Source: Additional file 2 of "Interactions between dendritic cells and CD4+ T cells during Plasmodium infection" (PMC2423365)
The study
The authors use a mouse malaria model (Plasmodium yoelii) to examine how dendritic cells (DCs) present antigen to, contact and activate naive CD4+ T cells.

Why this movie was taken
To watch live contacts between the two cell types. DCs grown from mouse bone marrow were pre-incubated with P. yoelii-infected red blood cells (uninfected ones in the control movie), then loaded with OVA peptide 323-339. Naive DO11.10 T cells, which recognise this peptide, were added. Single greyscale panel, apparently transmitted light, no fluorescent marker; 60x oil objective, 37°C. The methods state one image every 10 s for 20 min, starting 1 min after adding T cells; 118 frames fit this. No clock, scale bar or cell labels are printed.

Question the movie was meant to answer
How do DCs and T cells behave towards each other when they meet, and for how long do they stay in contact?

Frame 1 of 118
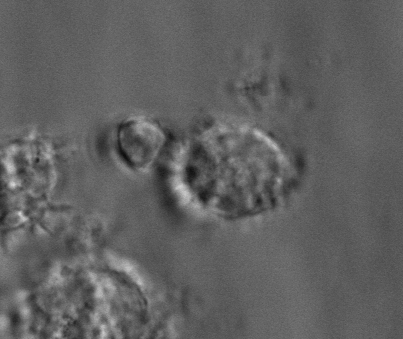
Dendritic cells (DCs) and naive CD4+ T cells are meeting here at the start of antigen recognition. The large, granular cells are most likely the DCs: one lies mid-field, one is partly in view with fine spiky processes, and a third has a broad, veil-like edge. The small, smooth, compact cell beside the central DC is probably a DO11.10 T cell, since naive lymphocytes are mostly nucleus with little cytoplasm. No marker confirms these identities.

The DCs should display OVA 323-339 on MHC class II. Because it was added as peptide, presentation needs little antigen processing, so the movie mainly tests how the cells find, hold and release each other after the DCs have met infected or control red cells. In other systems, a T cell crawls over a DC, and sufficient T-cell receptor signalling raises calcium, slows the cell and stabilises an immunological synapse. Weaker signalling favours brief contacts.

About a minute after mixing, the T cell is already next to the DC, with a blunt corner pointing toward it. That slight asymmetry could mean early polarisation or a first touch, but the narrow zone between them is blurred, and no broad, flattened interface is visible. One frame cannot distinguish approach, scanning or chance settling.

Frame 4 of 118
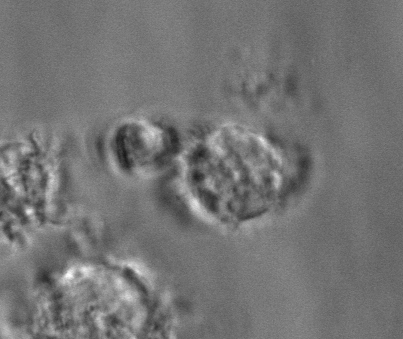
The central DC's veil reaches the T cell's near side, so a first touch probably happens within this half minute. Over the first 20 s, while focus is fairly steady, the upper end of the veil sends a thin strand to the T cell's DC-facing edge, and the T cell's blunt corner rounds off. This fits an actin-driven DC membrane sheet meeting a lymphocyte surface that is itself remodelling, and it weakens the idea that the corner marked stable polarisation toward the DC. Membranes overlapping at different heights would look the same, so contact is likely rather than proven.

By the end, a dark lobe lies on the T cell's DC-facing side and abuts the veil. This could be a thin T-cell protrusion, and a fainter crescent was already there 20 s earlier. However, focus shifts in the last 10 s, altering every cell at once, so neither a tighter contact nor withdrawal of the neighbouring DC's spiky processes can be claimed. Any junction involves only a small part of the T cell's edge, and no flattened synapse is visible.

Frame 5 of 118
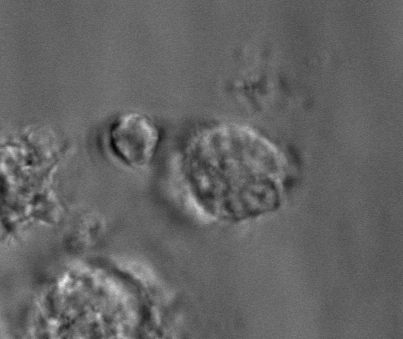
The T cell comes away from the central DC instead of holding on. Once focus recovers, its body lies about a fifth of a cell width farther from the DC than before the focus shift, while the DC body has not moved, so the T cell itself has travelled. A clear gap of nearly half a T-cell width now separates it from the DC's granular body, and the veil strand that met its edge is no longer visible. In other systems, T cells that scan a DC without forming a synapse also do not flatten (PMC4549951), so a brief, low-adhesion encounter fits, although passive drift of a loosely settled cell would look similar.

The dark lobe on the T cell's DC-facing side is also gone. A thin actin-based protrusion could have touched and been pulled back this fast, but the lobe may have been only an out-of-focus edge.

The neighbouring DC's fine processes are distinct again, which suggests they were never withdrawn. The central DC shows a pale, smooth skirt on its T-cell side, probably a thin veil outside the focal plane, so contact through such a veil is not excluded.

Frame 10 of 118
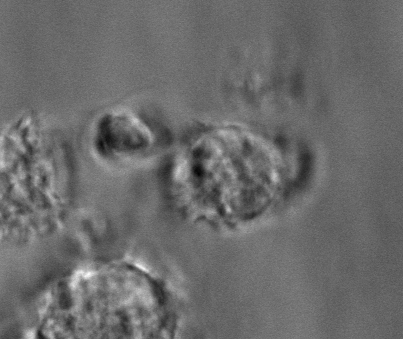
The T cell is polarising while still beside the central DC, without settling into a firm contact. Over about 30 s its rounded outline becomes a teardrop, tapering toward the DC. The tip barely moves, while the far side extends away by roughly a third of a cell width; the focus is steady then, so this is real remodelling, probably actomyosin-driven. The taper could be a probing protrusion. Equally, crawling T cells have a broad front and a narrow rear (uropod), so the cell may be starting to leave, perhaps with its tail tethered.

In the last 10 s the focal plane changes and a dark lobe again spans the gap to the DC. Its return with a focus change makes my earlier extend-and-retract reading less likely: it may be a persistent out-of-plane membrane link, or only defocus.

Meanwhile the neighbouring DC remodels its edge, replacing spikes with a smoother ridge before the focus changes, as expected of a ruffling DC.

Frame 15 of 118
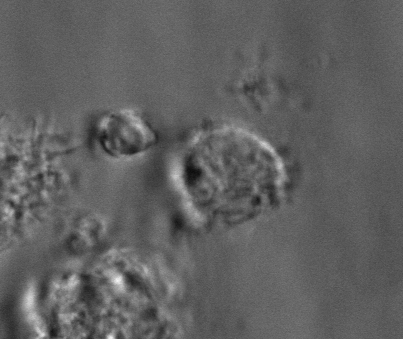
The T cell stays tethered to, or at least poised beside, the central DC, while the DCs do most of the moving. Over these 50 s it keeps its taper toward the DC and its far side advances no further, so my suggestion that it was starting to leave is weaker. The dark lobe beyond its tip persists for 40 s, then vanishes when focus shifts in the last 10 s, which favours an out-of-plane structure or defocus over a retracting protrusion. No broad synapse is visible.

The lower DC pushes out a rounded, textured bulge that grows over 20–30 s before the focus change, probably an actin-rich ruffle or a pressure-driven bleb. The central DC briefly shows a short process on its lower flank, away from the T cell. Such surface activity could widen a DC's reach. The DC on the T cell's other side now shows a fine process pointing toward it, but refocusing may simply have revealed this, and no contact is clear.

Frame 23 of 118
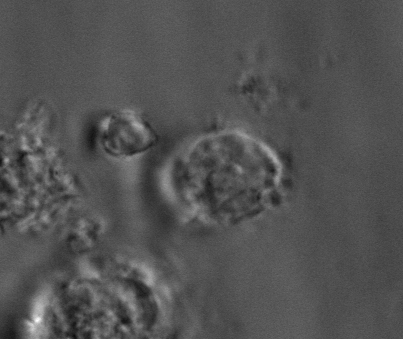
The T cell stays poised while the DCs around it keep reshaping their surfaces. Over these 80 s its body and its taper toward the central DC hardly change, and there is still no broad synapse. It could be held by a thin out-of-plane tether, or it may simply not be crawling on this substrate; stillness alone does not show T-cell receptor signalling.

The central DC gradually becomes more oval, its pale margin advancing beneath the T cell's tip by roughly a fifth of a T-cell width, mostly in the second half. This slow advance probably reflects a spreading, actin-driven veil, though it does not close clearly on the T cell.

The neighbouring DC's process toward the T cell shortens and disappears within about 40 s without visible contact, and stays absent once focus recovers, so it was probably withdrawn. That DC then forms a broad lobe where upright spikes had stood. The lower DC's bulge subsides into a layered rim, which fits a transient ruffle or bleb.

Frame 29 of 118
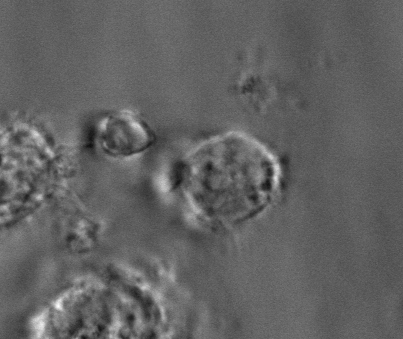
The neighbouring DC reaches the T cell's rear with a fine process, the first visible DC approach to the T cell on that side. The process appears at about 30–40 s, extends within 10 s into the dark shadow along the T cell's rear edge, and is still there, fainter, at the end. Its speed and thinness fit a filopodium or a folded veil edge, both actin-based. A touch is likely but not resolved, because the shadow hides the last stretch; the T cell keeps its place and its taper toward the central DC. Focus on it is fairly steady, so these changes are probably real.

Meanwhile the same DC loses its upright lobe and rounds up, leaving a ragged tuft. A second fine strand runs from the tuft to the small granular body nearby in the last 20 s, and could be a retraction fibre or a new filopodium.

The central DC also becomes rounder. The lower part of its veil draws back, but the upper part stays out as a local knob that keeps its forward position or edges slightly closer, so the veil's earlier advance is partly retained as the cytoplasm recedes behind it. Fine spikes flicker on its lower flank for 10–20 s, and the lower DC keeps ruffling.

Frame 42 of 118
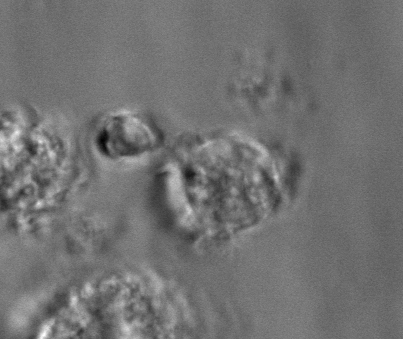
Both DCs reach the T cell in turn, but neither link lasts. In the first 10 s the neighbouring DC's fine process becomes distinct and runs straight to the shadow at the T cell's rear; 10 s later it is bent and shorter, and by 20–30 s it is gone. The central DC meanwhile lengthens its local knob, over 90 s of steady focus, into a ridge about one T-cell width long, as expected of an actin-driven veil or ruffle.

A focus step about 40 s before the end then reveals a thin strand joining the ridge's upper end to the underside of the T cell near its tip. This is the clearest bridge between them so far. It is lost within 10 s without another large focus change, so it was probably withdrawn or broken; only a small hook remains below the tip. It may have existed earlier out of focus. The T cell neither travels nor flattens, so these touches fit weak, brief adhesion rather than a synapse.

The central DC also extends a slender process from its lower flank, which bends and is later reduced to a ragged tuft. The neighbouring DC spreads back out, loses the strand to the small body, then sprouts spikes and a loop-like fold, perhaps a macropinocytic ruffle, although no engulfment is visible. Activity on all sides suggests general surface sampling.

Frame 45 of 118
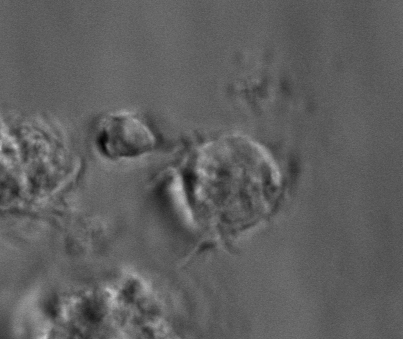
The central DC keeps remodelling its surface around a T cell that still has not moved in. The ridge on its T-cell side persists for these 30 s and becomes narrower and better defined, as expected of a thin, upright membrane sheet, although refocusing may add to this. Fine folds now lie between the ridge and the T cell's tip. They may touch it, but the T cell has not flattened against them, and its blunter tip in the last 10 s coincides with a focus change.

A slender process reappears on the DC's lower flank, reaching toward the lower DC. Its tip is near full reach within 10 s, over half a T-cell width, so it may have swung into focus rather than grown. My earlier report that it was reduced to a tuft may therefore have been partly loss of focus. The process then broadens at its base, perhaps as a small web of membrane.

The neighbouring DC forms a smooth, curved fold on its near edge, probably another ruffle, without reaching the T cell.

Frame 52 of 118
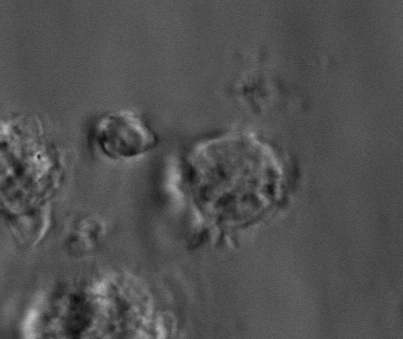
The central DC withdraws the folds that lay closest to the T cell, so the possible touch noted earlier does not mature into a stable contact. The folds are still there for the first 10–20 s and are gone about 20 s later, while the T cell's appearance, and so the focus, is fairly steady. The T cell keeps its place and its taper, neither following nor being pulled, so any adhesion there was probably weak. The ridge outlasts the folds, then blurs and seems to break up in the last 20 s, partly through refocusing. The long process on the lower flank shortens to a cluster of stubby spikes.

The neighbouring DC contracts away from the T cell by about a third of a T-cell width, losing its curved fold. As its body retreats, a long, curved process emerges on its lower side within about 40 s and persists. It could be a trailing, still-attached strand, or a new actin-based extension or the edge of a veil. It points away from the T cell, again suggesting undirected DC remodelling.

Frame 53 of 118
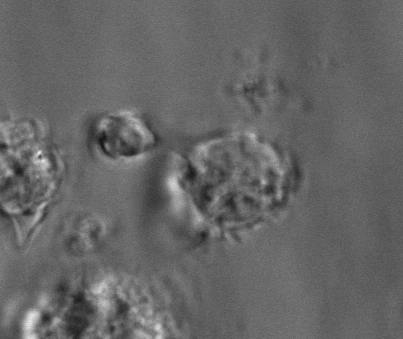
The neighbouring DC is probably holding a thin triangular veil beneath it. In these 10 s its long, curved process straightens and swings by about a quarter of a T-cell width, so that its tip meets that of a second, fainter strand already present beside it. The pair now forms a V with a shared point, which favours my earlier veil-edge reading over a single filopodium. Two retraction fibres pulled taut from one attachment point would look similar. The same DC also shows a rounder upper lobe and a smoother rim facing the T cell.

The central DC reorganises its ridge, whose upper end is now a sharper, angled fold pointing toward the T cell's tip, while the spikes on its lower flank shorten and flatten. The T cell looks almost identical, so focus is probably steady there and the ridge was not simply breaking up, as I suggested. A gap of roughly a third of a T-cell width remains, with no visible T-cell response.

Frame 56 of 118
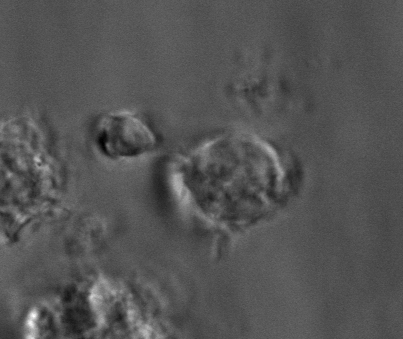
The neighbouring DC seems to be filling in and reusing the membrane beneath it. Over 30 s its V-shaped pair of strands narrows, and the space between them is lost into a granular lower margin, with one strand left as a slanting fold ending in a small hook. A veil being folded or filled by advancing cytoplasm fits this better than two simple retraction fibres, although focus drifts gradually. In the last 20 s, the same margin pushes out a ragged shelf toward the small granular body, probably an actin-driven ruffle; contact there is unclear.

The central DC consolidates its T-cell-facing ridge into a smoother band continuous with its lower edge. Its stubby spikes subside, then a short process appears on the lower flank within the last 10 s, again away from the T cell.

The T cell keeps its position and taper. A faint dark lobe returns at its tip, but as before this may be defocus, so no committed contact is shown.

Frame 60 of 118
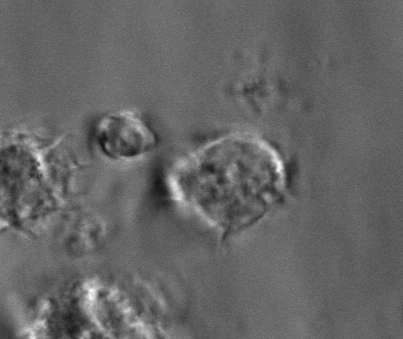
Both DCs redirect some of their surface activity toward the T cell, but neither gains a visible hold on it. While focus on the T cell is fairly steady, the neighbouring DC puts out a fine process from its upper T-cell-facing edge: it is faint after 20 s, distinct by 30 s and still there at 40 s. This speed fits a filopodium or the folded edge of a veil, both actin-based. Its tip stops roughly half a T-cell width short. A spiky lobe beside it appears only in the last 10 s, when focus shifts, so it may have been revealed rather than newly formed.

The central DC's smooth band shrinks into a blunt corner with granular cytoplasm behind it, probably as the cell body fills or takes up the sheet. On its lower flank, the process shortens, then persists as a point joined to a curved fold, suggesting a small veil.

The T cell stays in place. Its rounder, ring-like look at the end is probably refocusing, and no synapse is visible.

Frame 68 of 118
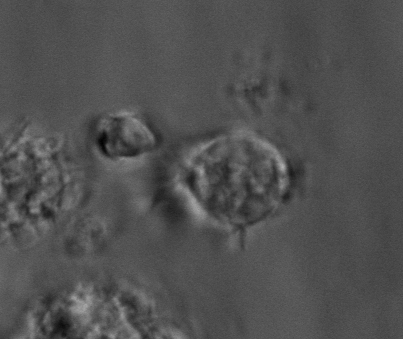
Both DCs withdraw the extensions that had faced the T cell, so another round of probing ends without a synapse. The neighbouring DC loses its fine process within about 10 s and its spiky lobe over the next 20–30 s, rounding into a compact, granular body. It then spreads again, and by the end has a thin, curved fold on its T-cell side and a rounded bulge below. This retract-and-respread cycle probably reflects alternating cortical contraction and actin-driven protrusion.

The central DC's blunt corner sharpens and sprouts a small fan of fine spikes, clearest at 30–40 s, directed below the T cell rather than at its tip. They fade by about 70 s as the cell rounds and the corner draws back, leaving a pale margin on its lower side. The process on its lower flank flickers with focus, then reappears as a thin, straight strand further along, perhaps a new filopodium.

The T cell keeps its position and taper. Its ring-like look disappears, supporting refocusing as the cause.

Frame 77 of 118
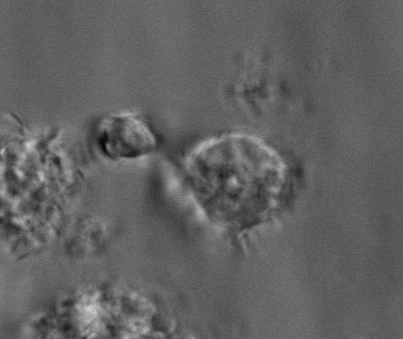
The central DC again extends membrane toward the T cell, this time as a broad sheet rather than spikes. Over the first minute its T-cell-facing corner and lower margin straighten into a pale band. In the last 20 s this band reaches almost to the underside of the T cell's tip, while the granular body behind it draws back slightly. A thin, actin-supported veil left ahead of retracting cytoplasm would fit. The T cell's appearance suggests fairly steady focus, but the band's upper end is blurred, so touch is possible, not proven. The T cell neither flattens nor travels. The DC's straight lower strand is lost within about 50 s, and short spikes replace it.

The neighbouring DC's T-cell-side fold swells into a rounded lobe over 30 s, then collapses within about 20 s, consistent with a transient ruffle or bleb. Spikes and curved folds follow around its edge, many facing away from the T cell, so general surface sampling remains the better explanation.

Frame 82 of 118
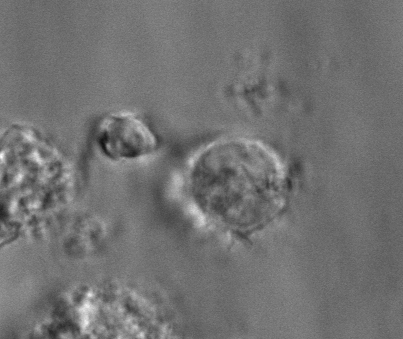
The central DC pulls its veil back from the T cell, ending another approach without a synapse. The upper end, which almost reached the T cell's tip, draws back within 10 s. The rest shrinks over the next 40 s to a short, lumpy margin as the cell body rounds and its lower spikes shorten. The T cell keeps its place, taper and appearance, so focus is probably steady and any touch was too weak to pull it.

The neighbouring DC also rounds up, losing the spikes on its T-cell side within 20–30 s. Its top edge swells into a smooth, granule-poor lobe, which flattens into the granular body by the end. That sequence fits a bleb driven by cortical contraction and then reabsorbed, though a folding ruffle is possible.

From about 30 s, a blurred dark streak strengthens between this DC and the T cell's rear. It may be an out-of-plane DC veil or a trailing T-cell membrane; a defocus shadow is not excluded, so contact remains unproven.

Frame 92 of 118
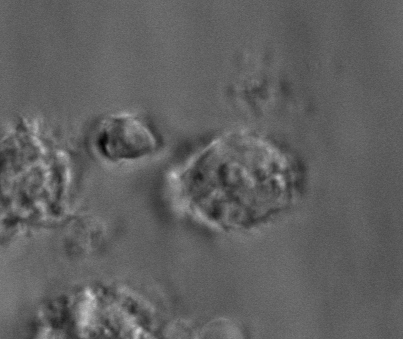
The neighbouring DC sweeps a thin veil past the T cell and onto the small granular body, then takes it back without holding either. Its T-cell-facing edge first straightens. Fine folds reach the small body by about 50 s, and by 70 s a long, taut edge slants down to it, but most of this is gone 10 s later. That speed fits an actin-supported sheet folding back. By the end, the DC has an upright fold facing the T cell, spikes on top and a thin strand toward the small body. The dark streak behind the T cell lies alongside this DC's edge, then fades, which makes a lasting link there less likely.

The central DC changes from round to lemon-shaped, with a sharp, veil-like corner about half a T-cell width short of the T cell's tip. Its opposite end also lengthens, so this is not purely T-cell-directed. The T cell does not respond visibly.

Beside the lower DC, two smooth, granule-poor domes appear in the last 30 s, probably blebs or inflated veils, although separate cells drifting in are possible.

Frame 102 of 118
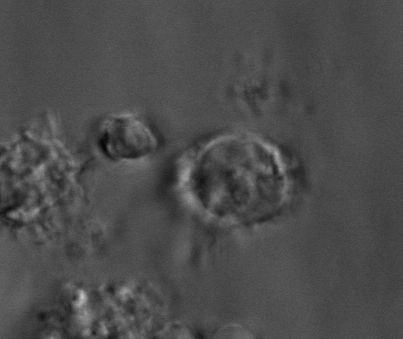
Both DCs switch from broad folds to finer processes near the T cell, still without capturing it. The central DC's veil corner swells into a smooth, rounded lobe within 20–30 s and shrinks to a bead by 50 s, consistent with a collapsing ruffle or small bleb. Short, straight spikes replace it at 70–80 s, aimed below the T cell's tip and probably filopodia, but are lost by the end. The cell body rounds up, and thin strands show on its lower flank, perhaps partly revealed by a late focus change.

The neighbouring DC loses its upright fold and spreads. Its edge advances about a quarter of a T-cell width, its ragged lower margin reaches the small granular body, and by 80 s a fine process points toward the T cell's rear. It remains at the end, bent and very close, but touch is not clear. The T cell keeps its place and taper, so neither DC's probing triggers visible spreading or a synapse.

The domes beside the lower DC persist, making short-lived blebs less likely.

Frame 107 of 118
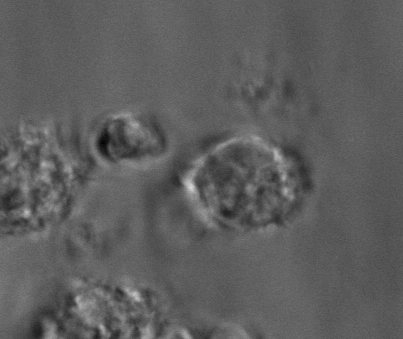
The neighbouring DC takes back the fine process that had come close to the T cell's rear, so that near-touch also ends without capture. The process loses its clear outline within 10–20 s. The DC then rounds up, and its ragged lower margin draws away from the small granular body, probably through cortical contraction. A short tuft still faces the T cell at the end, and faint upright streaks reappear beside the T cell's rear. Focus changes in the last 20 s, so these may be out-of-plane folds rather than new contacts.

The central DC's smooth T-cell-facing rim bulges into a crescent by 30 s, then gathers into a pointed corner, which fits a ruffle folding into a veil edge. A faint rounded outline below it may be a veil outside the focal plane.

The T cell stays in place. Its tip looks broader toward the central DC, but this comes and goes with focus, so neither spreading nor a synapse is established.

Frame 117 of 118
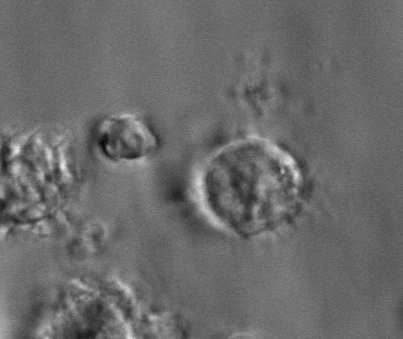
The neighbouring DC reaches for the T cell's rear once more and again lets go. After a focus step at about 40 s, a hooked process from this DC is seen ending at or very near the lower edge of the T cell's rear. By 60 s it has been replaced by a thin, triangular veil whose outer edge lies against the shadow along the rear. The veil breaks up within the next 10–20 s, leaving a fan of fine spikes. The change from hook to sheet after the focus step is probably real and fits fast actin remodelling; touch is likely but not resolved. The T cell does not turn, follow or spread. By 80 s a slender process reaches close to the small granular body, but it is gone 20 s later, as expected of a brief filopodium or veil fold.

The central DC's pointed corner flattens within 20 s, becomes a short lobe, then spreads into a smooth crescent along its T-cell side as the granular body rounds up and lies farther from the T cell. Short spikes line its lower flank, facing away from the T cell.

The T cell's broad tip disappears when focus changes, so it was not spreading. Since its early shift it has barely travelled, and no lasting synapse has been visible. Its stillness could reflect weak adhesion or a hidden tether, and does not by itself show antigen recognition.

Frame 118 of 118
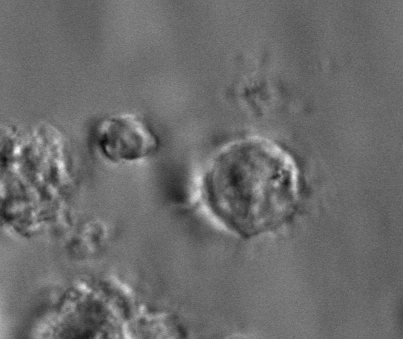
The central DC starts folding its T-cell-facing veil again, so the movie ends in mid-probe rather than in a stable contact. In these 10 s its smooth crescent gathers into a blunt, angular ridge, probably an actin-driven ruffle, while the lower-flank spikes flatten into a smoother edge. A blurred dark patch beside the ridge extends toward the T cell; it may be veil outside the focal plane or only a defocus shadow. The ridge itself stops well over half a T-cell width short.

The neighbouring DC loses its fan of fine spikes and becomes rounder, consistent with another brief cortical contraction. The T cell looks almost identical, so focus on it is probably steady and these DC changes are likely real.

For this pair, the DCs supplied nearly all the motion and every approach was brief. No lasting synapse was visible, though a hidden tether remains possible. One T cell cannot show whether parasite exposure affected this outcome.

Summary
DCs loaded with OVA peptide should display it on MHC class II, while naive DO11.10 T cells test it through their receptors. In other work, OT-II T cells that formed stable synapses with peptide-pulsed DCs flattened and stayed over an hour; scanning cells did not flatten (PMC4549951). Here one probable T cell seemed to touch the central DC's veil in the first 30 s (frames 2–4), then moved away by about a fifth of its width (frame 5). By 1.5 min it was a teardrop tapering toward that DC (frame 10), and it kept that shape and place to 19.5 min.

The DCs supplied nearly all later motion, cycling through veils, ruffles, spikes and rounding, probably by actin protrusion and cortical contraction. The central DC bridged to the T cell by a thin strand at about 6.3 min (frame 39), gone 10 s later; its folds or veil came near again at about 7 min (frames 42–47) and 12.5 min (frame 77). The neighbouring DC's fine processes reached or nearly reached the T cell's rear at about 4.5–5 min (frames 28–30), 17 min (frames 100–102) and 18.5 min (frames 111–113). The movie ended with a wider gap and no visible synapse.

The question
The movie answers this partly. The DCs probed repeatedly, the T cell stayed put, and visible touches or near-touches lasted from about 10 s to a minute. None became a clear, lasting contact. Actual contact duration cannot be measured: focus steps hid or revealed structures (especially frames 4, 10–14, 39 and 111), and an out-of-plane tether could have lasted throughout.

The paper's other movie shows a different outcome. There, round cells move several cell widths past one DC, and one stays against its veils for about 8 min (its frames 20–69, if also 10 s apart), becoming two-lobed before it leaves. So longer contacts can occur in this type of assay. Which movie is the infected condition is uncertain, and each shows few cells, so the difference cannot be assigned to *P. yoelii*.

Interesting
1. The T cell kept its taper toward the central DC for about 18 min without crawling (frames 10–118). It could be tethered, polarised without traction, or in poor health. It is also angular and, if magnification is equal, smaller than the round, mobile cells of the other movie, so its health and identity are less sure. The persistence is clear, the cause unknown. Membrane dyes with z-stacks, calcium imaging and a viability dye, with and without peptide, would separate these.

2. The central DC's body shifted away from the T cell by roughly 0.4 T-cell width between frames 25 and 118, more than half of it after frame 97. This may be slow DC migration or retraction as it rounded; it argues against progressive engagement. I am moderately sure of the shift, not its cause. Tracking many DCs with and without T cells would test whether it is directed.

3. The neighbouring DC repeatedly reached toward both the T cell's rear and the small granular body, without visibly holding either (frames 28–30, 88, 100–102, 111–115). Similar treatment of cell and debris suggests general sampling rather than a T-cell-specific response. My confidence is low; labelled debris, an actin reporter and fluid-phase dextran would test uptake.

